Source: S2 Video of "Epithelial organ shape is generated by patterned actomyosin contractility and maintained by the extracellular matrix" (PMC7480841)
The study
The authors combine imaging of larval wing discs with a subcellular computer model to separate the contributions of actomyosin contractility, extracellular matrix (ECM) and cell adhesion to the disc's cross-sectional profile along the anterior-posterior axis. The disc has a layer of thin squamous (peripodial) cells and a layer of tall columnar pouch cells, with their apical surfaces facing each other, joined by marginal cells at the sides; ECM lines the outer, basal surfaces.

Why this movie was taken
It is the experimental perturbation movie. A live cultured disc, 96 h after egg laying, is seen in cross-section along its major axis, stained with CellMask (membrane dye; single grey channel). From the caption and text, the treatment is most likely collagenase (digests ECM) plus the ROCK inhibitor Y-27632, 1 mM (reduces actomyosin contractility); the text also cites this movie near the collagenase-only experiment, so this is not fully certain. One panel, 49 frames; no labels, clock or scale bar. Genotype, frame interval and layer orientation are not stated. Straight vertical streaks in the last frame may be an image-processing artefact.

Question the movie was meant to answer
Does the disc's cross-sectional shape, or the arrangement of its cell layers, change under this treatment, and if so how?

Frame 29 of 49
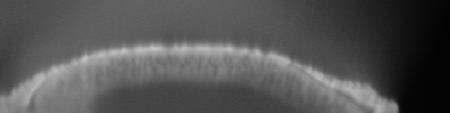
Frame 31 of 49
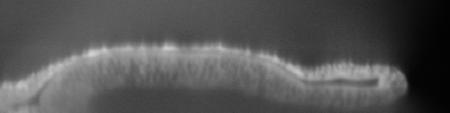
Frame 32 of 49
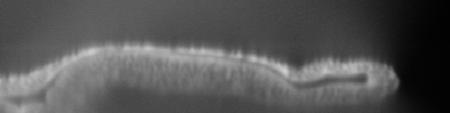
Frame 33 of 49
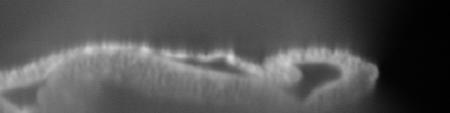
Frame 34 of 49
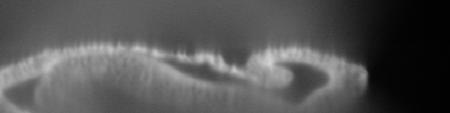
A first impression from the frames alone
Thickening of the outer sheet spreads from the margins toward the centre. Frames: the outer layer is thick and palisade-like on both flanks by frames 29 to 31, while it stays a thin rim over the central pouch. The thick zone occupies more of the sheet by frame 34, and the last thin, wavy strip thickens by about frame 36. Inference: a squamous-to-cuboidal change may propagate inward instead of occurring everywhere at once. The whole outer surface faces the bath, so simple collagenase access does not obviously explain that order. Cells near the margin may start less stretched or have weaker ECM, or each cell may shorten only after its neighbour yields. The background does not predict a moving front.

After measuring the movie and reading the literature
Thick disc edges were there all along
In one fly wing disc whose outer matrix was being digested, the thick edges of the covering sheet were already thick before they swung fully into view, and the thin middle then shrank by about 40 per cent and thickened, so a wave of thickening starting at the edges is not shown, although a small inward advance on one side cannot be ruled out.

The wing disc is a flattened sac: a thin peripodial sheet covers the tall pouch, and cuboidal margin cells join the two. The first reader saw thick flanks beside a thin centre, then a thick sheet everywhere, and proposed a squamous-to-cuboidal change travelling inward.

First, what could not be tested. There is one section of one disc, sampled every 5 min. Single bulges of the sheet cannot be followed through frames 28-34, and nothing reports collagen or myosin. The cause is untested.

The picture itself is there. Frames 29-34 show thick flanks and a thin centre, and the strip over the new gap is thicker by frames 36-38. It measures 4-8 px at frame 33 and 8-13 px at frame 38, although one of three sites is almost flat.

What fails is the start of the supposed wave. Both flanks, two of two, are at least about as thick before the shape change as after it. The right is 18.5 px in frame 1, 16.0 px at frame 31 and 12.5 px at frame 38; the left is about 19 px at frames 15 and 26 and 17-22.5 px later. Two high values on the right at frames 28-29 come where the flank is clipped. Figure 1E draws cuboidal margins in the untreated disc, and Figure 9 shows this disc's thick left margin at 0 min. Unbending brings this tissue into view.

Does the thick zone then advance by converting thin cells? The thin stretch shortens from 309 to 185 px. If cells simply left it at constant width, about 10.6 of 20.6 bulges should remain; 16.3 do (26 early and 13 late frames). Most of the shortening is therefore narrowing of what stays, with spacing falling from 15-18 to 10-11 px. But the count is not constant. About 4 of 20 bulges disappear, at every threshold, and the right thick zone grows from 92 to 135 px with 7 then 12 bulges. That may be a small advance, tissue rolling round the tip, bulges hidden in the fold, or a shifting section. Left-side spacing also hardly changes in some blocks. I cannot separate these.

The paper discusses the inversion and the gap, not peripodial thickness. Its model shows rounder squamous cells near the margin although matrix is removed everywhere at once. Peripodial shortening with myosin II is known in leg discs. A wave across the pouch is not supported; rapid shortening despite probable ROCK inhibition is what remains.

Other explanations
1. Partial inward advance: the thin sheet shortens and a few edge cells also become thick, mainly on the right (about 25%). For: about 4 of 20 bulges lost and about 5 gained in the right thick zone. Against: no rise in flank thickness; the tip is not a fixed point, since unbending rolls new tissue round it and the right flank thins from 16.0 to 12.5 px between frames 31 and 38 as it lengthens, which fits spreading; the deep fold also hides bulges.
2. A full margin-to-centre wave that converts thin cells one after another (about 5%). For: the last thin strip is central-right. Against: flanks thick from frame 1 and too few bulges lost.
3. Uneven shortening without propagation, the strip over the gap lagging because it is stretched (about 30%, as a modifier that can hold together with the best explanation). For: the late strip spans the new gap between dome and fold. Against: the apposed sheet elsewhere is unresolved, so its timing is unknown.
4. Moving section plane as a substantial contributor (about 15%). For: neighbouring tissue leaves view at frames 28-29 and large motion at 27-34; it could change bulge counts. Against: flank thickness similar before and after.
5. Blur makes the early centre look like a rim: true before about frame 30, but does not explain the change after frame 33, where lumen backs the sheet.

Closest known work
Nearest: PMC7480841 (source, opened), the same disc in Fig 9 and the untreated cuboidal margins in Fig 1E. It does not measure the peripodial sheet or claim a front.
PMC6589077 (opened, passages): leg disc peripodial sheet; matrix bears tension first, the monolayer then shortens and withdraws by myosin II. Same: peripodial shortening linked to matrix loss. Differs: leg, developmental, no collagenase plus ROCK inhibitor.
PMC6035286 (opened, passages): matrix removal and columnar-to-cuboidal change in the wing proper; cites myosin-driven peripodial removal (Aldaz 2013, not opened). Differs: other layer.
PMC13728232 (opened, passages): wing disc curvature change after local collagen IV loss, suppressed by Y-27632. Differs: disc proper, ecdysone, no peripodial thickness in the passages read.
PMC11637009 (opened, passages): wing eversion; peripodial removal only mentioned.
PMC7703951, PMC4359740 (not opened, search openings only): a wave of follicle cell flattening, a reverse change in another tissue.
Left as new: only the measured shortening of the thin sheet (309 to 185 px, 1 disc) under probable ROCK inhibition; I found no paper reporting it, in a limited open-access search.

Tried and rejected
- My first claim that bulge number is nearly constant: narrowed after the single-frame test, which shows a loss of about 4 of 20.
- Straightened strips as a thickness kymograph: good for the outer surface and flank wedge, not for the inner edge over the apposed centre.
- Following single bulges through frames 28-34: identity lost at 5 min sampling.
- Fixed x-window spacing: noisy and confounded by tissue motion; replaced by counts between hand-read landmarks.
- Half-maximum thickness failed on the left flank; replaced by an edge-slope method checked on synthetic slabs.
- Central thickness before frame 30: unresolvable, abandoned.
- S1 Video as a repeat: it is a simulation, not counted.

